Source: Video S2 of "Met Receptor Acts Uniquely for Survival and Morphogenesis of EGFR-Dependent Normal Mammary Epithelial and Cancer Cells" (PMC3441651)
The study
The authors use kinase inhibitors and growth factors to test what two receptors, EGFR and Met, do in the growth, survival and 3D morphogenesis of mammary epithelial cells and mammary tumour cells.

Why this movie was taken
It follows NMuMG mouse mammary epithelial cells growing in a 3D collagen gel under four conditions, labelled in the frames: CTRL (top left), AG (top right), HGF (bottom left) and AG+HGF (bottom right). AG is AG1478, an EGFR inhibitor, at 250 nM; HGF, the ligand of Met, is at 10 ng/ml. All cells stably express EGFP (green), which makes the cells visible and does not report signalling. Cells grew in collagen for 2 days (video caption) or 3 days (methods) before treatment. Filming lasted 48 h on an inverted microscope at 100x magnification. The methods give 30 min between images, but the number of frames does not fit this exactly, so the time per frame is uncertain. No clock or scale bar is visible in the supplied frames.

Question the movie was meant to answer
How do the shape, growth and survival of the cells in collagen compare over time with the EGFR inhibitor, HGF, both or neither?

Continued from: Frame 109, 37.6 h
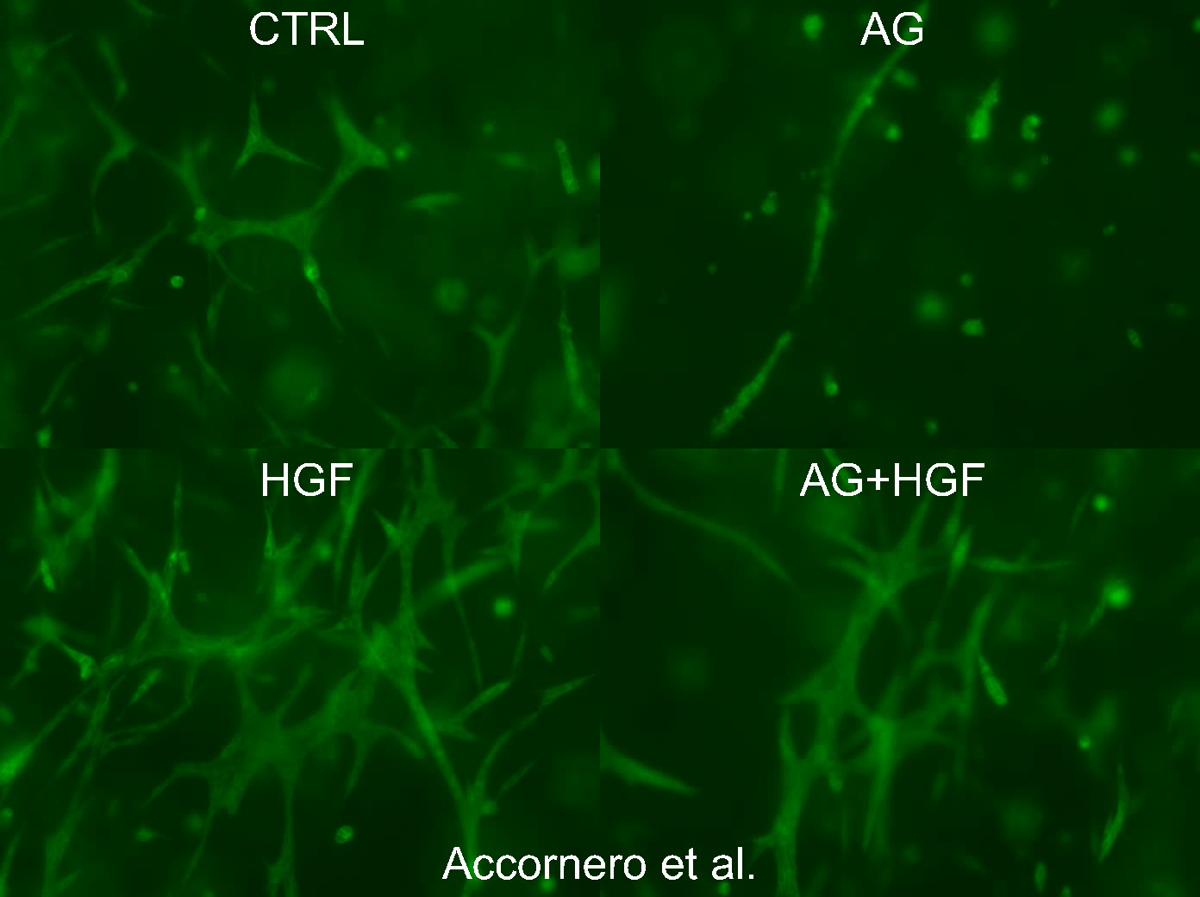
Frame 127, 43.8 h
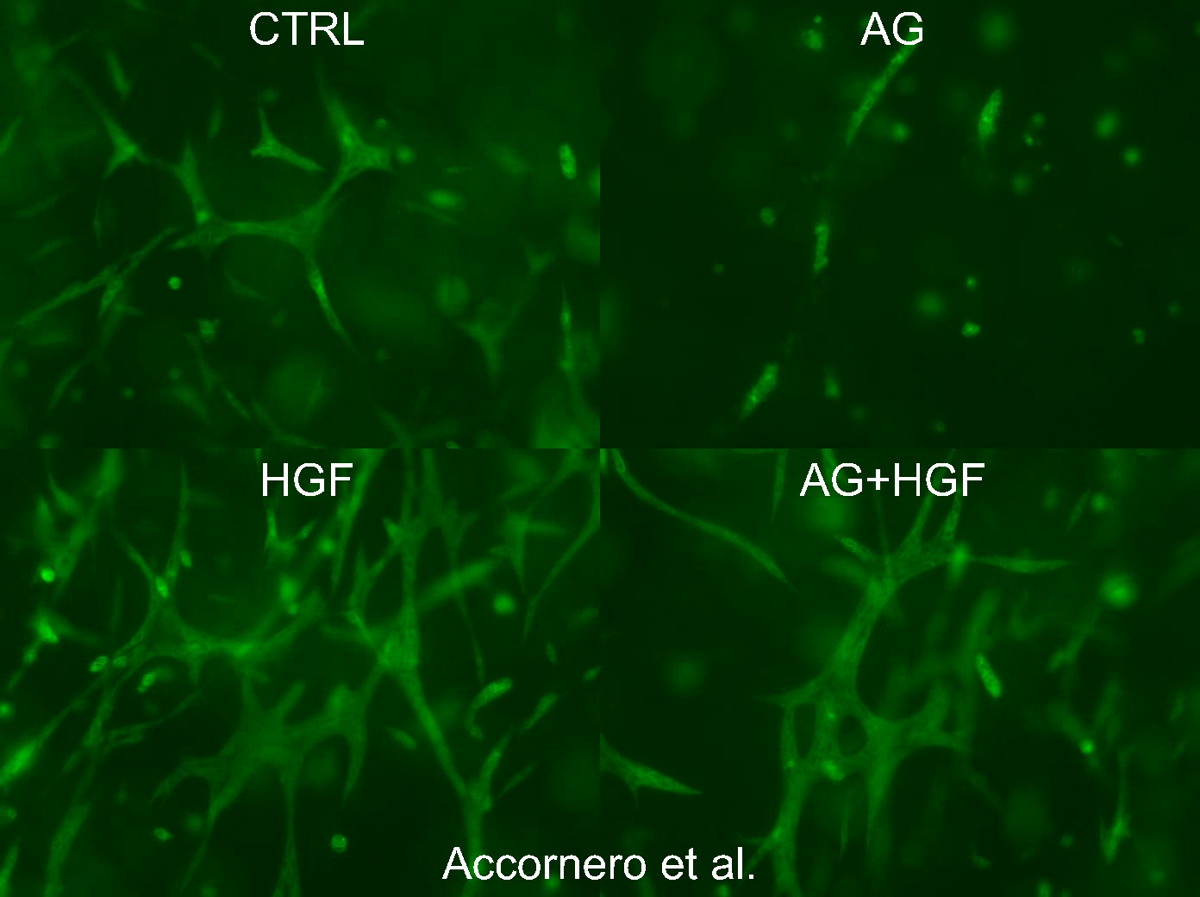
EGFR inhibition has now reduced the long cord to isolated remnants. Under AG, the upper half thins from about 39-40 h and then parts, so three grainy pieces lie along the cord's old path by 43.8 h. The middle piece has shrunk to a short rod and the lower one to a stub, while neighbouring clusters of small bodies become sparser. Contraction alone would gather this material into thicker clumps, but the summed EGFP signal, which rose during the early retraction, is now about 30% below its starting value. Cells are therefore probably dying and losing EGFP, most likely by apoptosis, though some may have left focus.

AG+HGF cords keep their trunk and loop, so Met still protects multicellular integrity without EGFR kinase activity. The sideways spike almost loses its link to the head near 40–41 h and regains a thin one by about 42 h. That protection is incomplete: single cells beside the HGF network become short and rounded, and a grainy spindle near the AG+HGF loop shortens. Control cells keep their main cord and downward branch, but one isolated spindle collapses into a lumpy body and a Y-shaped structure loses part of its outline, partly perhaps through a refocus near 43 h. Cells joined in cords thus seem to fare better than isolated ones, except under AG alone.

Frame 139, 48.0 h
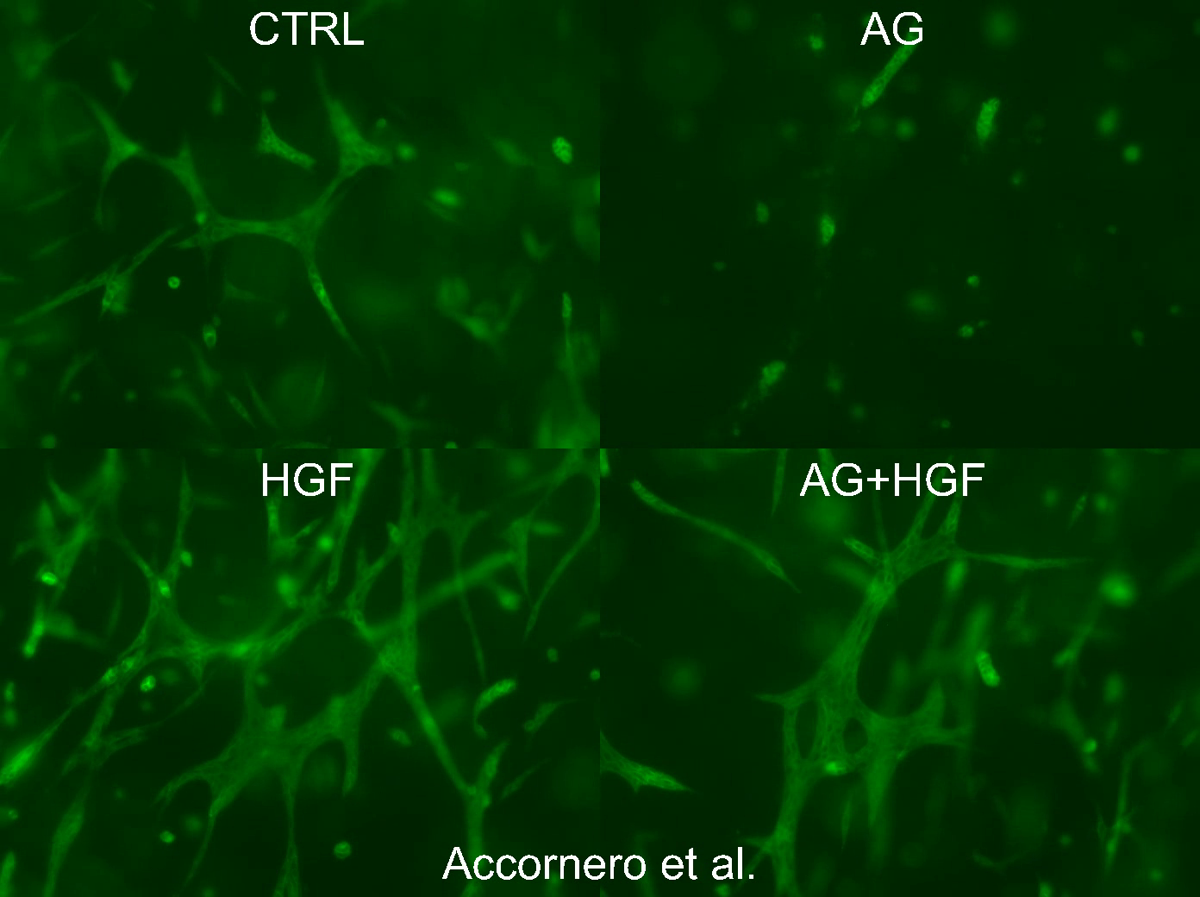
EGFR inhibition has now left mostly cell remnants where the long cord stood. Under AG, the upper piece shortens from its free end, leaving small fragments behind. The middle rod shrinks to a compact body, and the lower piece shortens to a stub trailing faint bits. Fragments left along the old path favour apoptotic break-up over contraction alone, although no death marker confirms it. EGFP-lit cells now cover about 40% of the area they covered at the start under AG, but more than three times their starting area in each of the other three conditions.

With AG+HGF, the cords keep their trunk and loop, and the sideways spike stays stretched with a thin link to the head, so Met probably sustains protrusion and survival without EGFR kinase activity. Its neighbouring grainy spindle becomes more compact, however, so some single cells remain unprotected. HGF cords appear to link across a gap to a neighbouring hub, while a rounded cell flattens along its cord and a curved cell beside it rounds up.

Control cells keep their main cord and downward branch, but edge spindles shorten and a small branched cell turns grainy. Basal EGFR activity thus seems necessary for cord maintenance unless Met is activated. Brighter EGFP per cell inflates the area gains, so cell number remains uncounted.

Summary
NMuMG cords probably persist by balancing actomyosin contraction with protrusion, matrix grip, cell-cell junctions and survival signals. All four cultures began with elongated cells and cords. Under AG alone, cells withdrew fine branches by 6.3 h, and the smaller cord broke by about 7 h and contracted into a clump and a rod by 12.5 h. Up to about 19 h total EGFP signal rose while cord length halved, so cells were retracting rather than vanishing. The larger trunk lasted longer: it was lumpy at 25.0 h, beaded by 31.3 h, severed by 37.6 h and reduced to separate remnants by 48.0 h, when the signal was about half its starting value. This sequence suggests early loss of protrusion and grip, followed by probable apoptosis. The study's companion close-up of AG-treated cells agrees: two single cells retract and round, then break into small bodies from about 25 and 38 h, and a cord breaks up later. With AG+HGF, cords kept their trunk, closed a loop by about 12 h and kept their spikes, so activated Met probably sustains the programme while EGFR is inhibited. HGF cells built the densest visible network, but also started about twice as dense as the control. Control cells branched and connected, partly by recruiting a neighbouring cell, and their main cord lasted throughout. Some isolated cells contracted in every condition.

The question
The movie answers partly. Shape is clearest: by 12.5 h AG cells have retracted, whereas control cords branch, HGF cords form a network and AG+HGF cords keep spikes and connections. Cord persistence also separates clearly: 37.6 and 48.0 h show AG breakdown, while main cords survive in the other three conditions. Cell survival is only inferred, because fragments suggest apoptosis without a death marker; elsewhere, HGF lowers caspase activity in 3D-cultured mammary progenitors [PMC4498445]. Growth is partly resolved: EGFP-lit area more than triples in control, HGF and AG+HGF but falls to about 40% under AG. The proportional gain with HGF is no larger than in control, and brighter EGFP, spreading, migration and refocusing contribute alongside any division. One field per condition, different starting cords and a single inhibitor limit how far this generalises.

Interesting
1. The larger AG cord outlasts the smaller one by more than a day, and joined cells often outlast isolated cells elsewhere. Junctions or shared matrix contacts may support survival. Confidence is moderate to low, given few structures. A caspase reporter could be combined with E-cadherin blockade, in cords grouped by size.

2. Cords in control, HGF and AG+HGF develop smooth, inward-curving edges between branches; AG+HGF cords enclose small gaps, and the HGF network opens larger spaces as crossing strands withdraw by 37.6 h. The cells may hold these networks under contractile tension. Confidence is moderate for the shape, low for the force. Laser cuts, myosin inhibition and collagen-displacement mapping would test it.

3. A rounded AG cell appears to divide near 13.6 h, and its daughters stay compact although later blurred; AG remnants also stay along the old cord path at 48.0 h. EGFR inhibition may let a committed cell finish division but not respread, and aligned collagen could hold remnants in place. Confidence is moderate for the division, low for the rest. A cell-cycle reporter with collagen reflectance imaging, then washing out AG at different times, would test whether cells can respread and regrow along these tracks.

